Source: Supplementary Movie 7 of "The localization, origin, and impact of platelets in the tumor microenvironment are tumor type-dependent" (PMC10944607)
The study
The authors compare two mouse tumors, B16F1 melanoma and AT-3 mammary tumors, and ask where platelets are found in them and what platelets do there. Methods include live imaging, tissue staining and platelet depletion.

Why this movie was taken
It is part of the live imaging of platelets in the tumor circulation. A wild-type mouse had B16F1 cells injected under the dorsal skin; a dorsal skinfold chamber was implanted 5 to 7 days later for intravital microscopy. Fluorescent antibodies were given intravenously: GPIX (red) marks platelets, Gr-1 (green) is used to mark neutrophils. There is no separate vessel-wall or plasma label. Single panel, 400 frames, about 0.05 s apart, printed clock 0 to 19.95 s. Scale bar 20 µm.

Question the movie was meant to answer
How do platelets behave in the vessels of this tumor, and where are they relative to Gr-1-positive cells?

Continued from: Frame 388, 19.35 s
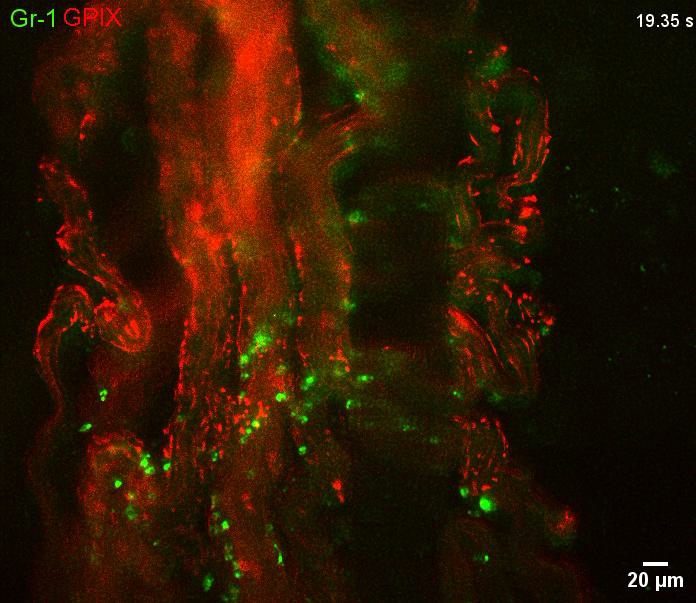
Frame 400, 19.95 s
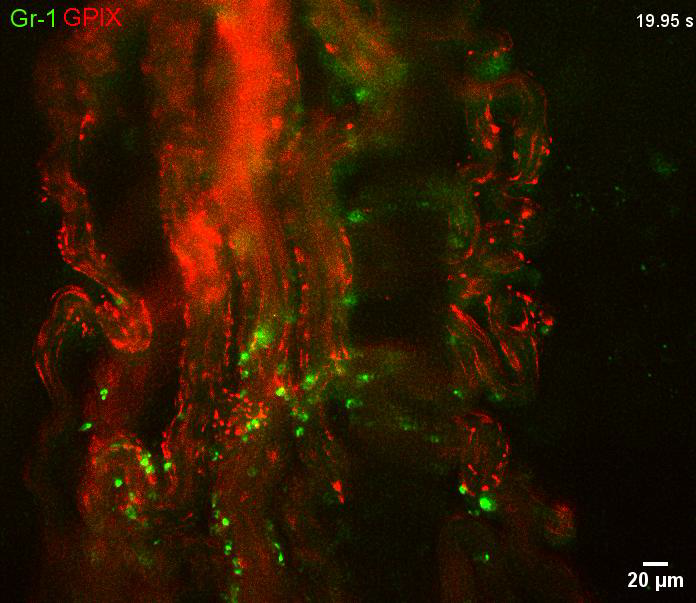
Platelets keep flowing through the tumor vessels to the end of the recording. In the left central channel, the dense GPIX patch that had loosened gathers again from about 19.65 s and stays compact but ragged through 19.95 s, probably as another platelet-rich stream crosses the focal plane. In the left-hand loop, platelets streak around the bend, crowd there near 19.75 s, then separate again, so no plug forms.

Most Gr-1-positive cells shift only a few micrometers in 0.6 s, as rolling predicts, and most left-hand cells stay arrested. The freely carried cell rounds a bend at about 0.2 mm/s, some fifty times faster than the rolling cells, and is lost from view by 19.90 s. Beside the central cluster, platelets remain separate dots, some nearly still.

The small GPIX deposits still hold. Over 20 s, most platelets here circulate, while about twenty small deposits stay attached without obvious spread. Most lie away from Gr-1-positive cells, and the one seen to touch a cell stayed behind when that cell moved on; a few others rest beside arrested cells throughout. Brief contacts, binding and platelet activation remain untested.

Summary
Blood carries platelets rapidly through this melanoma's vessels, while Gr-1-positive cells, presumably mostly neutrophils, interact slowly with what are probably vessel walls. From 0 to 19.95 s, platelets perfuse the parallel channels and coiled loops, streaking in fast flow (roughly 0.2–0.5 mm/s in the left central channel) and appearing as dots where flow is slower or crosses the focal plane. Flow fluctuates without stopping: the left-hand loop slows from about 3.0 s and recovers by about 4.0 s, and neighboring branches change in opposite directions between 11.30 and 12.15 s. The dense GPIX patch in the left central channel dims and refills within fractions of a second (14.00–14.25 s), just after the channel below it brightens, fitting platelet-rich blood moving toward the trunk better than a thrombus.

Gr-1-positive cells in the central channels creep toward the trunk at about 2–8 µm/s, consistent with rolling, and slow but do not stall around 11.3–12.15 s. Most in the left-hand vessels hold throughout, but one lets go at about 10–11 s and creeps away. About twenty small GPIX deposits also persist, most in the right-hand coils.

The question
The movie answers partly. Most platelets circulate as separate cells; a minority adhere as small, scattered deposits, and no large growing thrombus is seen. Beside the central Gr-1-positive cluster, platelets linger for about a second or more before rearranging, so slow flow or weak attachment is possible. Overlap with arrested left-hand cells comes and goes, the longest run lasting about half a second (10.95–11.5 s). The deposit right of the cluster touches a Gr-1-positive cell until about 5 s, then stays fixed as that cell moves away, favoring independent adhesion. At least three deposits lie within a few micrometers of stationary Gr-1-positive cells throughout, so lasting contact there cannot be excluded. Without a wall label or depth information, contact and intravascular position remain uncertain; GPIX cannot report activation. One short field cannot represent the tumor.

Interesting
Gr-1-positive cells mostly roll in the central channels but arrest in the left-hand vessels, and the release of one after about 10 s shows that some arrest is reversible. Endothelial adhesion molecules or shear may differ between these vessels, or some stationary cells may already be outside. I am confident of the contrast, unsure of the cause. Label the wall and plasma, measure shear, and block P-/E-selectin or β2 integrins.

Neighboring branches speed up and slow down out of step (11.30–12.15 s), over times longer than a heartbeat. Resistance may shift as leukocytes or red cells enter branches; tissue motion, probably from breathing, adds flicker. Confidence is moderate, because streak length also depends on focus. Line scans of labeled red cells with simultaneous heartbeat and breathing records would separate these causes.

Platelets linger as dots beside the rolling cluster throughout, even when nearby branches accelerate (14.40 s). At the pocket's edge they move about 30–50 µm/s, and some inside barely move. A low-shear pocket at the junction could promote encounters without stable aggregation; confidence in the slow motion is good, in its cause low. Fast volumetric imaging could track individual platelets, with a P-selectin or activated-integrin label to test activation.

